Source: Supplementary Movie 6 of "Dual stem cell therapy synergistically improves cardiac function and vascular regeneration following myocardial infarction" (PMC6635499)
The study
The authors make cardiomyocytes from human induced pluripotent stem cells (hiPSC-CMs), inject them into infarcted rat hearts with or without a patch carrying human mesenchymal stem cells, and test heart function, vessels and the fate of the injected cells.

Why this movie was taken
To follow injected cells in heart tissue, the authors made a GFP-expressing version of the line. hiPSCs (DF19-9-11T) were given EGFP with a retroviral vector, sorted for GFP and differentiated with small molecules (CHIR99021, then the Wnt inhibitor C59). The movie shows these cells in a dish, before any injection. Green is EGFP, a cell label that does not report calcium or voltage; grey is the transmitted-light image. It is a single view; green is overlaid in the first frame and absent in the last, and the reason is not stated. Culture day, frame interval, playback speed and scale are not given.

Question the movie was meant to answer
How do the GFP-labelled cells behave in culture after cardiac differentiation, and where is the GFP signal?

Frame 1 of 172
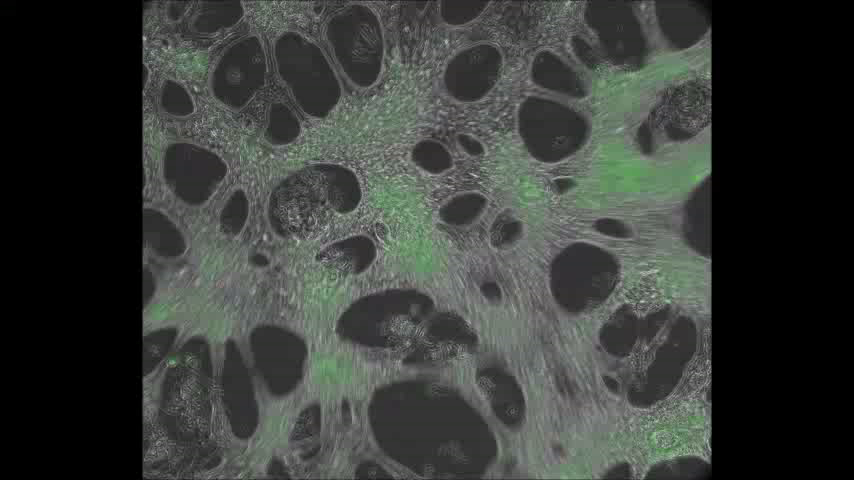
These human iPSC-derived cells have joined into a continuous tissue-like net, with broad strands running between smooth-edged openings. In other hiPSC cardiomyocyte cultures, sparse seeding of the stem cells favours nets over flat sheets, and the nets beat with larger movements (PMC5940117); here, tension in the strands probably helps round the openings. Upper tissue looks finely grained, while the lower and right-hand strands look drawn into streaks. Streaks could be aligned cells, but cells moving during the exposure would look the same, so this frame cannot establish alignment. Some openings hold loosely organised cells or material.

In other hiPSC cardiomyocyte cultures, CHIR99021 activates Wnt signalling to induce mesoderm (PMC6831300), and C59, which blocks Wnt production and secretion (PMC7312541), then favours cardiac fate. The resulting myocytes generate spontaneous action potentials. Calcium entry and release drive sarcomere shortening, and gap junctions spread excitation so that connected regions beat together. The movie can test for this through tissue movement, since EGFP marks cells regardless of calcium or voltage.

EGFP lies within the cellular strands and is nearly absent from the openings, but it is patchy, strongest in one broad right-hand band and in several islands. Uneven tissue thickness, or partial silencing of the vector during differentiation as seen for randomly integrated transgenes in mouse iPSCs (PMC4167328), could explain this. Because the label was introduced before differentiation, EGFP alone does not identify cardiomyocytes. A single frame shows the architecture but cannot yet show beating.

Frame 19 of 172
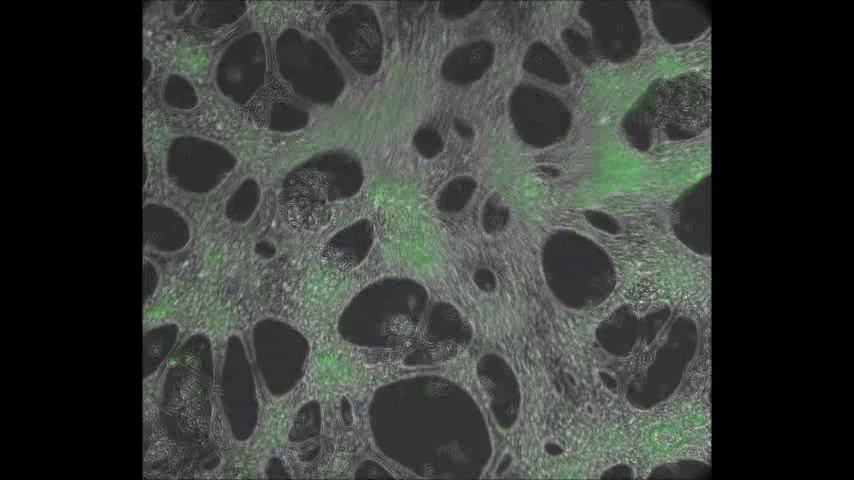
The tissue is beating: the network settles out of an earlier movement, creeps slightly inward while its grain stays sharp, and then shortens strongly. Openings on the left shift right and up, those on the right shift left and up, and central ones rise, so tissue converges on the upper centre. One small opening narrows almost to a slit, while the gap at the right margin widens as tissue pulls away from its edge.

The fast movement appears first in the upper and central tissue. By the current frame the upper openings have already begun to come back down, while openings in the middle and below are still rising. The lower tissue is not passive bystander everywhere: the opening right of the large lower one has risen as far as central openings have, whereas the lower left and lower-right corner move least. Excitation may be spreading through gap junctions, with calcium-triggered sarcomere shortening behind it, but tugging could also carry motion downward. This supports functional cardiomyocytes, though some cells may only be dragged.

Streaks vanish when the tissue slows and return with the fast movement, so they are largely motion blur, not aligned cells. The EGFP pattern stays almost in place while tissue moves beneath it, so the displayed label is not following the beat.

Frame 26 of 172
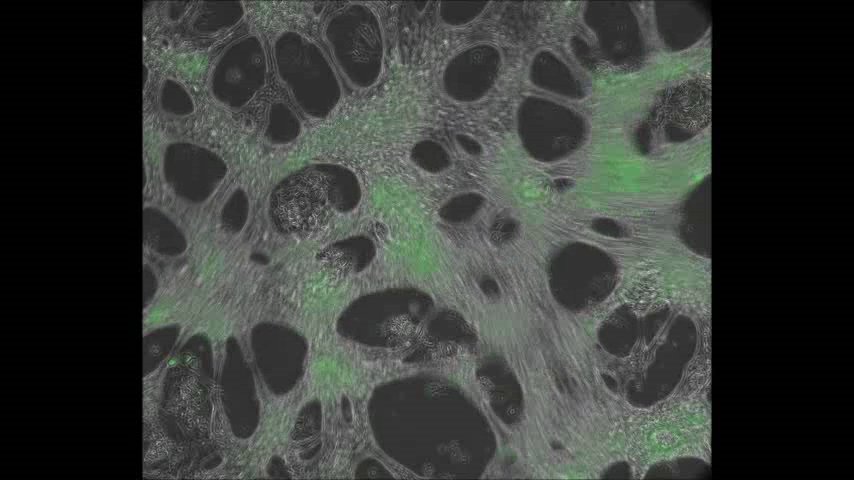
The beat passes from peak shortening into relaxation, and it does so from the top down. Upper openings drop first, while those in the middle and on the right are still held inward, the small right-hand opening closes completely and the lower tissue keeps rising. The opening right of the large lower one reaches its highest point then, about 4% of the field's width above its resting place and farther than any upper opening moves. Only at the current frame does general recoil begin: the near-slit reopens, right-hand openings move outward, and the lower tissue starts to drop, so the streaks below now record recoil.

Small openings in the middle flatten because their upper rims have come down before their lower rims. The zone of strongest compaction also moves from the upper centre to the middle as the upper tissue lets go. Earlier-activated myocytes above are probably returning calcium to their stores and lengthening while cells below still shorten, which fits downward spread of excitation. Tugging between regions, or slower contraction lower down, could produce the same order, and the picture updates in only a few steps, so conduction speed cannot be judged.

The EGFP pattern hardly shifts during all this, so it cannot show which regions are mechanically active.

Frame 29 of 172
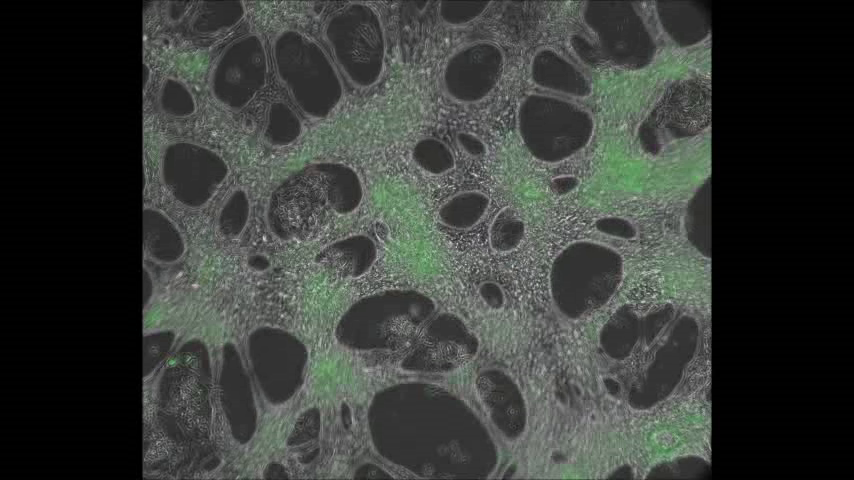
The network is relaxing: the central and right-hand tissue, pulled up and inward during the beat, has recoiled outward. The small central opening regains its rounded outline, the upper rim of the large lower opening drops back, and on the right, tissue returns toward the margin, closing the gap that had widened there. In other cardiomyocytes, SERCA and the sodium-calcium exchanger clear cytosolic calcium, letting cross-bridges detach. Stretched sarcomeres, matrix and attachments probably then restore length here.

The upper openings had dropped slightly past this position during the recoil and now edge back up, while the lower tissue completes the largest return. The central cells resolve as fine grains, and faint streaking persists in the lowest strands, which are settling last, consistent with later activation or passive drag. The recoil appears in a single image update, so its speed cannot be measured.

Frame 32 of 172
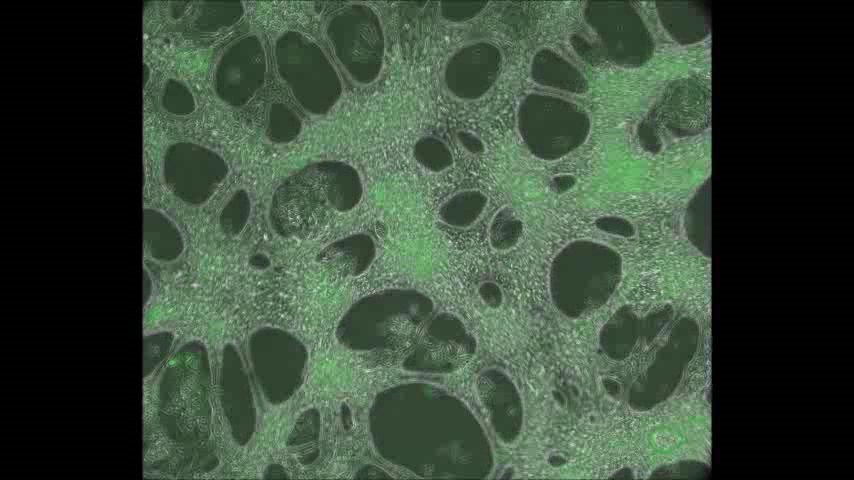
The tissue is finishing its relaxation and has almost come to rest. The lower strands, still streaked before, now resolve into separate grains, and the narrow opening beside the large lower one lengthens downward, so the lowest tissue settles last. That fits either later activation or slower passive recoil.

Meanwhile the upper and central network already draws slightly inward: right-hand openings move a little left, upper-left ones a little right, and central ones slightly up. This could be elastic rebound after the upper tissue overshot during recoil. It could equally be the first weak shortening of the next beat, since the direction is the same as in the contraction; one small image update cannot separate them.

The EGFP signal rises abruptly even over the empty openings, so this is a change in the overlay or display, not new expression or a calcium response. The brightest EGFP regions remain the same right-hand band and central island, consistent with stable differences in labelling or tissue thickness.

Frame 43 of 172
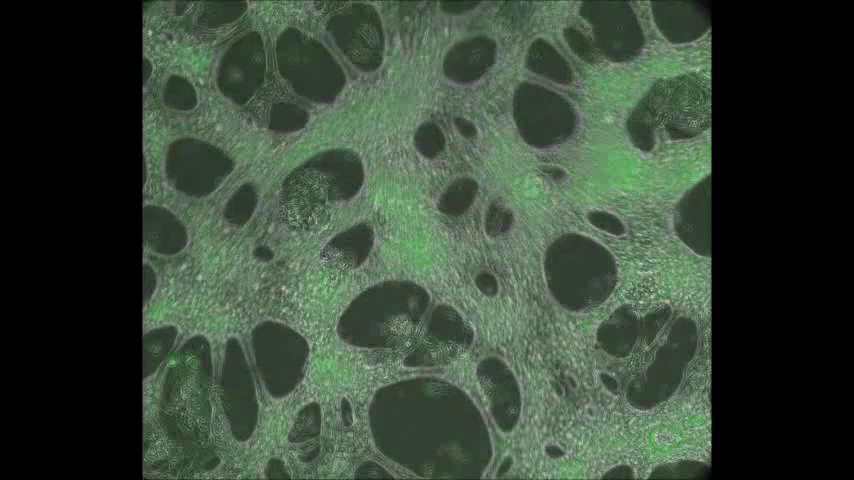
A second beat is under way, and it repeats the first. Grains stay sharp for about the first half of the interval, but the tissue is not quite still: openings creep a little further inward with each image update. Streaking then appears in the upper-centre strands, and only afterwards does most of the network pull toward that region. Right-hand openings move left and up, left-hand ones move right and up, central ones rise, and the same small opening narrows to a slit while the gap near the right margin widens. The lower left moves less, but the opening right of the large lower one rises about as far as the upper ones.

The matching pattern favours spontaneous, rhythmic activity from a stable source in the upper centre or just out of view, probably pacemaker-like myocytes whose excitation spreads through gap junctions. A fixed region of strong contraction pulling on weaker neighbours could look similar. Two beats are too few to judge regularity.

The inward creep runs into the contraction without reversing, which favours slow early shortening over elastic rebound from the last beat, though it does not exclude slow settling. The EGFP pattern stays almost in place as tissue is drawn past it.

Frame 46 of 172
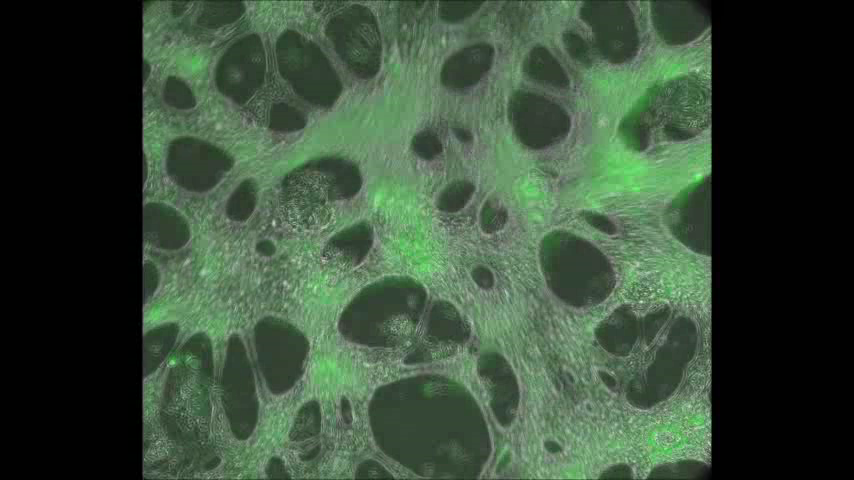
The second contraction is still deepening in most of the network, while the upper tissue has begun to let go, so movement now converges on the middle. Openings below the centre rise, those in the upper right and upper middle move down and left, and some on the far left edge in slightly to the right. The small opening that was still partly open at the last note is now nearly shut, while the gaps at the right margin widen as tissue pulls away.

The opening right of the large lower one makes one of the largest rises in this step, so tissue far below the upper centre is being drawn in late. The middle tissue compacts more as the upper tissue descends, which fits excitation recruiting myocytes below the upper-central region through gap junctions. Early lengthening of the upper tissue against a still-shortening middle contributes too, and different contraction speeds could give the same order. The movement arrives in a single image update, so the stillness before it is not a physiological plateau.

EGFP brightens abruptly and leaves fringes inside openings where tissue has withdrawn. The overlay therefore holds a near-resting position instead of following the beat.

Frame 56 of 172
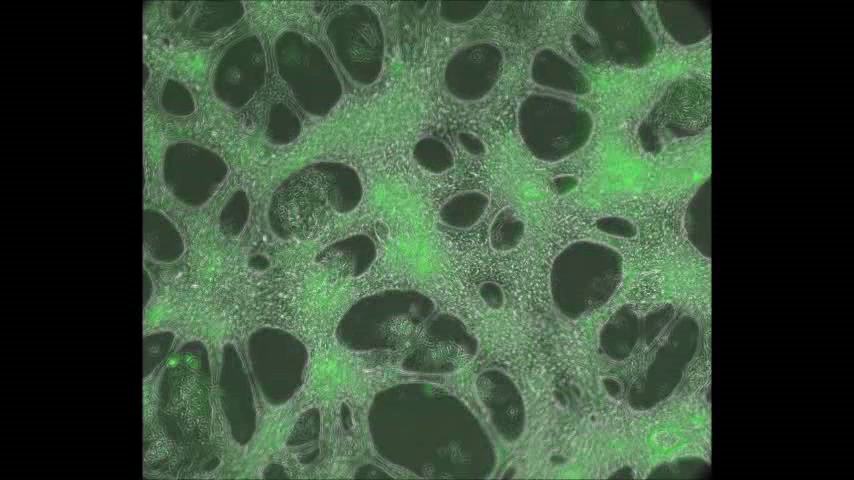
The second beat reaches its late peak and then relaxes almost to rest. Upper openings drop first while the lower tissue still rises to its highest point and the small central openings flatten. General recoil follows: openings on the left move left, those on the right move right, lower ones drop, and the slit near the right-hand EGFP-rich band reopens. Streaking clears from the upper and central network while the lower-right strands and the right-hand band stay streaked; all finally resolve into grains. As in the first beat, calcium removal and cross-bridge detachment probably start the lengthening, and elastic recoil helps it.

The upper tissue is therefore lengthening while the middle remains compacted and the lower tissue is still drawn up. The convergence seen just before thus combines early release above with continued shortening below. Later activation of lower myocytes would do this, and so would slower contraction or elastic lag.

EGFP fringes largely vanish as tissue refills their sites, while the bright patches hardly move, as expected if the overlay keeps a near-resting position.

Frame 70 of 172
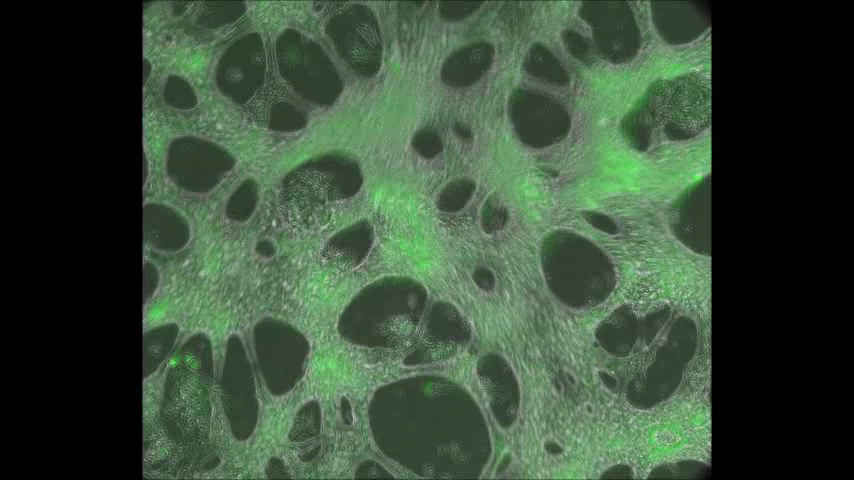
The network begins a third beat, and it pulls toward the same upper-central region as before. After a short interval with sharp grains and slight inward creep, fine streaks appear, arguably first in the right-hand band and then in the upper centre. Displacement then deepens quickly: right-hand openings move left and up, left-hand ones right and up, and the small slit beside the band nearly closes again. By the current frame the uppermost openings are already coming back down while the middle and lower ones still rise. The lower-left tissue stays grained and moves least.

Three beats come at roughly similar frame spacing, about 25 to 26 frames, which strengthens the case for spontaneous rhythm, probably from pacemaker-like myocytes exciting coupled neighbours. The blur points toward the upper centre from several sides, marking where tension converges. That need not be where excitation starts, and the early streaking on the right makes an upper-central source less certain.

EGFP fringes reappear inside right-hand openings whose rims have pulled inward, which confirms that the overlay does not follow the beat.

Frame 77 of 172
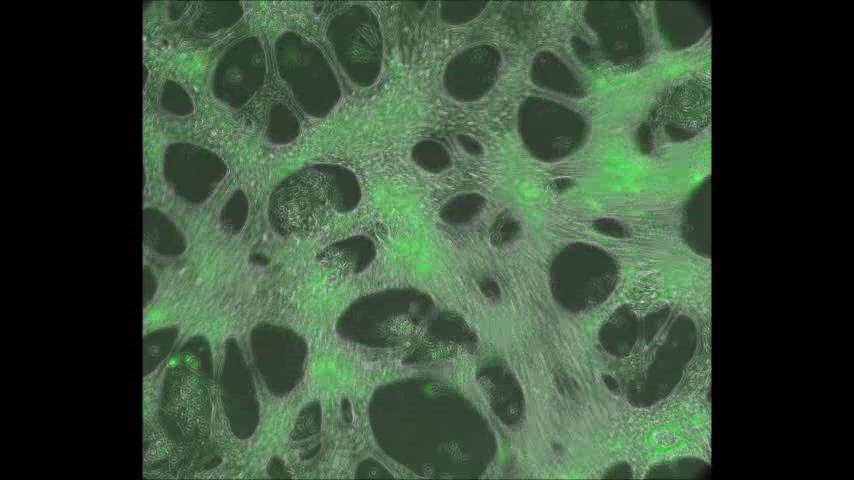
The third beat has turned from contraction to relaxation, and the upper-central network releases first. Upper openings drop while the right-hand tissue is still held inward and the opening right of the large lower one rises to its highest point. Most of the recoil then arrives in one image update: left-hand openings move left and right-hand ones right, lower ones start down, and the slit beside the EGFP-rich band reopens. Upper-central cells resolve into grains while the right-hand band, the middle left and the lower-central strands stay streaked. The stillness before each step looks like repeated images, not a hold in shortening.

Central openings flatten because their upper rims descend before their lower rims. Earlier-activated myocytes above have probably cleared calcium and are lengthening, while cells below are still being drawn up. That delay fits downward spread of excitation, though slower contraction below or passive lag through elastic tissue would look alike. The same order has now appeared in all three beats.

Most EGFP fringes disappear as rims return, so they report mismatch with the overlay, not signal change.

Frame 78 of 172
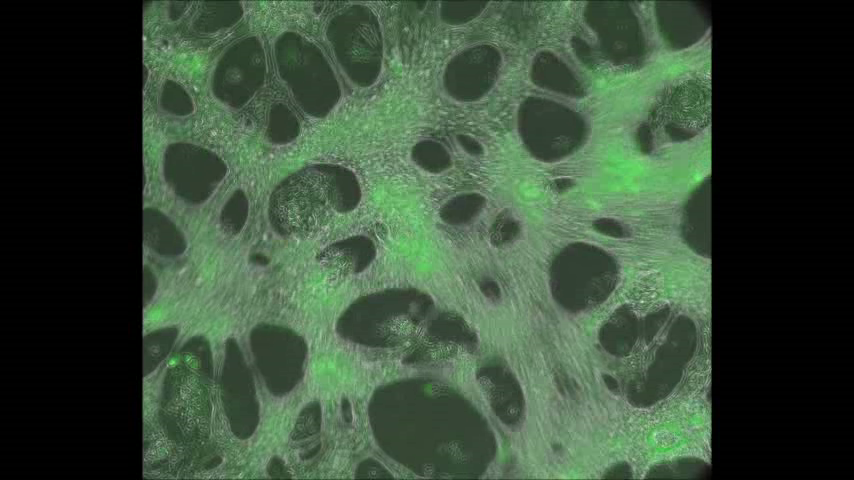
The network shows no further relaxation here: the openings keep their outlines, the slit beside the EGFP-rich band stays open to the same degree, and the same strands remain streaked while the upper-central cells stay grained. Those streaks record tissue moving during the exposure, so streaks with no displacement between frames most likely mean that one image is being shown again. This is therefore not evidence that the myocytes paused partway through lengthening, with calcium still holding cross-bridges attached in the lower-central and right-hand strands.

The late release of the lower tissue stays unresolved between delayed activation and passive elastic lag. EGFP is unchanged too, as expected for a stable label that does not follow the calcium or voltage cycle.

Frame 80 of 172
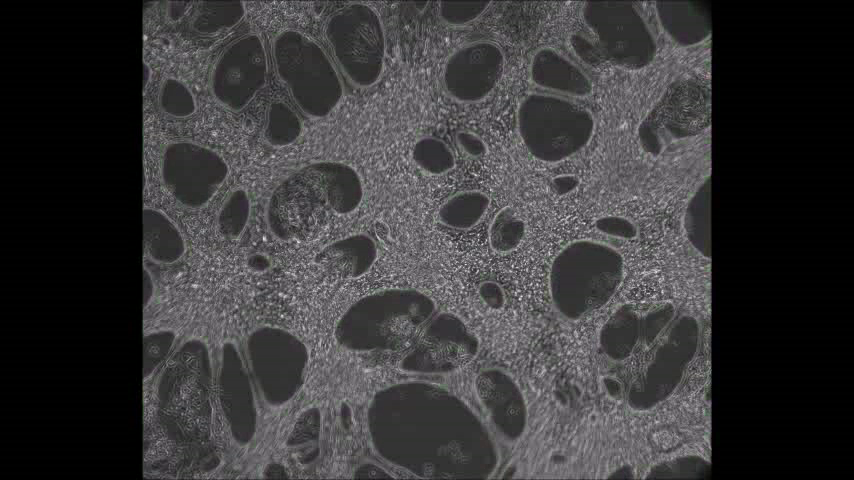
The third relaxation carries on into the lower and right-hand network. The large lower opening's upper rim and the small opening above it drop, right-hand openings shift outward, and the slit by the right-hand band opens further. Central and lower-central cells now resolve as grains, while fine streaks remain in the upper-right band and lowest strands, which are probably still settling. Myocytes here have probably cleared most of their calcium, with elastic recoil restoring length. The renewed motion supports the reading that the preceding stillness was a repeated image, not a pause in lengthening.

EGFP disappears within one frame, including the haze over cell-free openings, while the tissue stays intact. The overlay was therefore removed; bleaching, silencing or cell loss would not act this way. The tissue advances by the same step as at this point in earlier beats, so nothing suggests that time was cut out here.

With the label gone, the formerly EGFP-bright strands look smoother and less granular in transmitted light than EGFP-poor tissue. The match is moderate, but it suggests that the patchy label partly follows thickness, packing or cell type, and not only differences in expression.

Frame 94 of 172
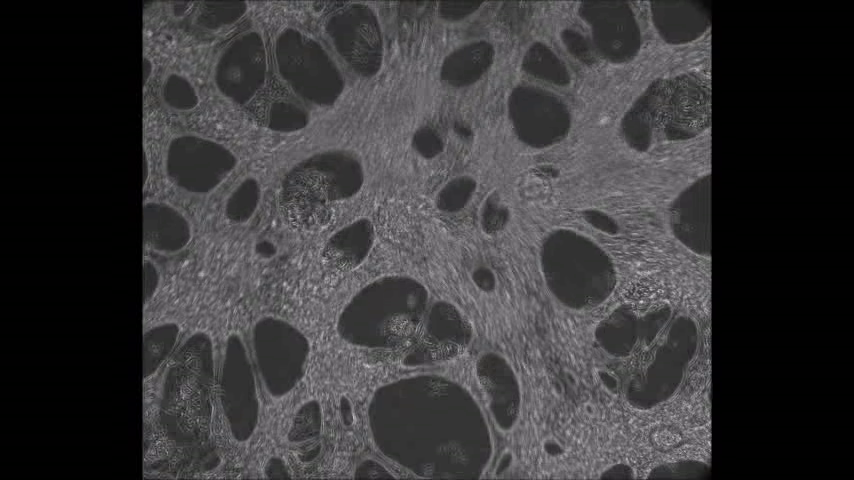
The network is contracting for a fourth time, pulling toward the same upper-central region. Right-hand openings first creep slightly left and up while the upper centre is still largely grained. Shortening then deepens sharply: central openings rise, left-hand ones move right and up, the slit beside the formerly EGFP-rich band nearly closes, and tissue draws away from the right margin. By the current frame the upper openings have already started back down while the middle and lower ones still rise. Lower-left tissue again moves least.

The early small shift could be elastic settling, but a similar shallow start preceded the earlier beats and ran straight into contraction, so a gradual onset is more plausible, with the first-activated myocytes taking up slack before calcium-triggered shortening recruits coupled neighbours. Where excitation starts remains unresolved.

Equivalent phases of the beat recur about every 24 to 26 frames, and the spacing has shortened slightly from the first interval. This supports a fairly regular spontaneous rhythm, though its rate in seconds is unknown. With EGFP no longer displayed, its relation to this beat cannot be assessed.

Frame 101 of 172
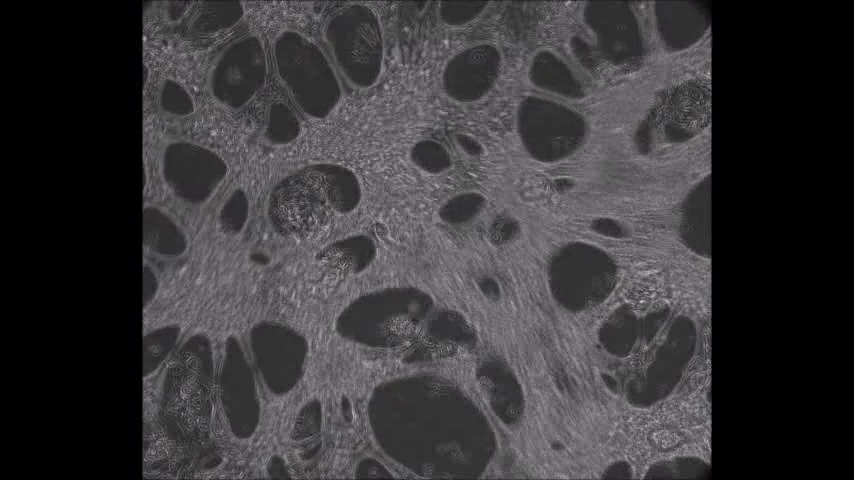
The fourth beat turns from contraction into relaxation, and the network does not release all at once. Upper openings keep dropping and left-hand ones drift outward while the slit beside the right-hand band stays almost closed and the lower tissue is still being drawn up. The opening right of the large lower one makes its final rise now, to about 4% of the field's width above rest, the largest excursion in the network. Myocytes above are probably already clearing calcium and lengthening as cells below and to the right still shorten or hold tension. Lower-right cells briefly resolve as grains while still drawn in, as expected where motion reverses at peak shortening.

General recoil follows: right-hand openings move right and down, lower ones drop, the slit reopens, and upper-central cells turn grained while the right-hand band, middle left and lower strands stay streaked. Delayed activation, slower local contraction or passive elastic lag could each explain this order. The stillness before each step looks like repeated images, not a contractile plateau.

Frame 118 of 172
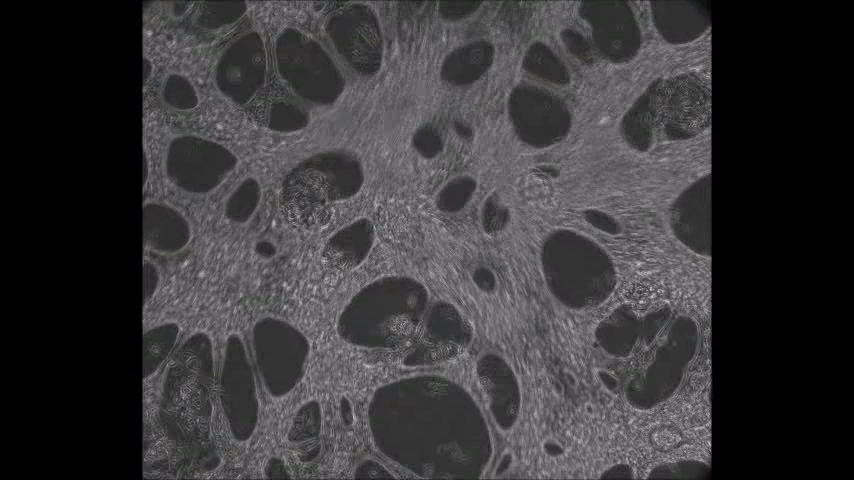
The network completes its fourth relaxation, settles briefly and enters a fifth contraction. The right-hand openings and the slit recover their relaxed outlines while upper and central cells sharpen into grains; the lowest strands still streak, so the lower tissue again settles last. As those strands sharpen, the upper and right-hand openings already drift slightly inward. The drift grows with each image update and runs into the contraction without reversing, which favours weak early shortening over elastic rebound, although rebound may add to its first step.

Fine streaks next gather in the upper centre, and shortening deepens in at least two steps: central openings rise, left-hand ones move right and up, right-hand ones move left and up, and the slit nearly closes. In the second step the upper openings already move back down. Much of the lower-left tissue stays grained. Calcium-triggered shortening is probably recruiting coupled myocytes, with passive pull on the periphery.

Similar deep contractions now recur about 24 frames apart, strengthening the case for a regular spontaneous rhythm. The repeated inward pattern suggests a stable mechanical layout, but does not locate the pacemaker.

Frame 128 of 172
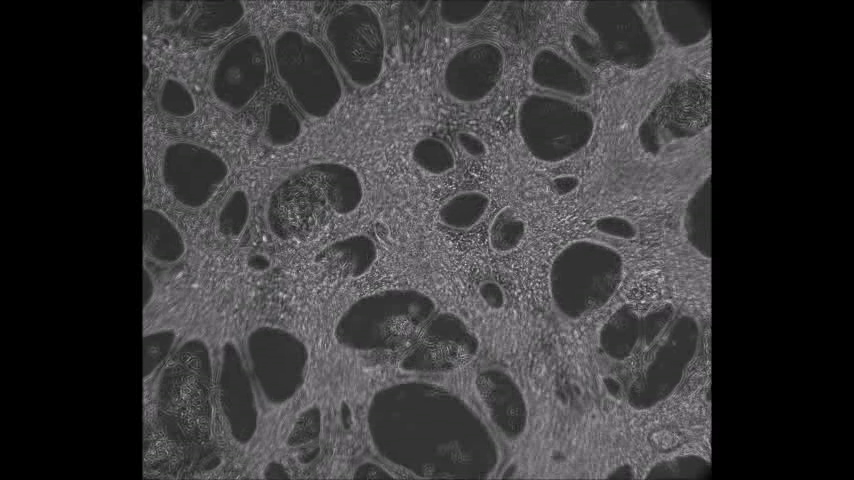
The fifth beat passes its peak and relaxes, again from the top down. The upper openings keep dropping and left-hand ones drift slightly outward, while the slit beside the right-hand band closes completely and the lower tissue rises further: the upper rim of the large lower opening climbs, and the opening to its right reaches its highest point. Upper myocytes are therefore probably lengthening while cells to the right and below still shorten, and the zone of strongest compaction moves from the upper centre to the middle.

Recoil then follows in at least two steps. The right-hand openings move right and down, and the slit reopens. Central openings flatten as their upper rims descend ahead of their lower rims. By now the upper and central cells are grained, while the right-hand band, middle left and lowest strands still streak.

This order recurs beat after beat, so it belongs to the tissue's stable coupling or mechanics rather than to chance, but it cannot separate delayed activation from slower local contraction or elastic lag. Stillness just before the peak again looks like repeated images.

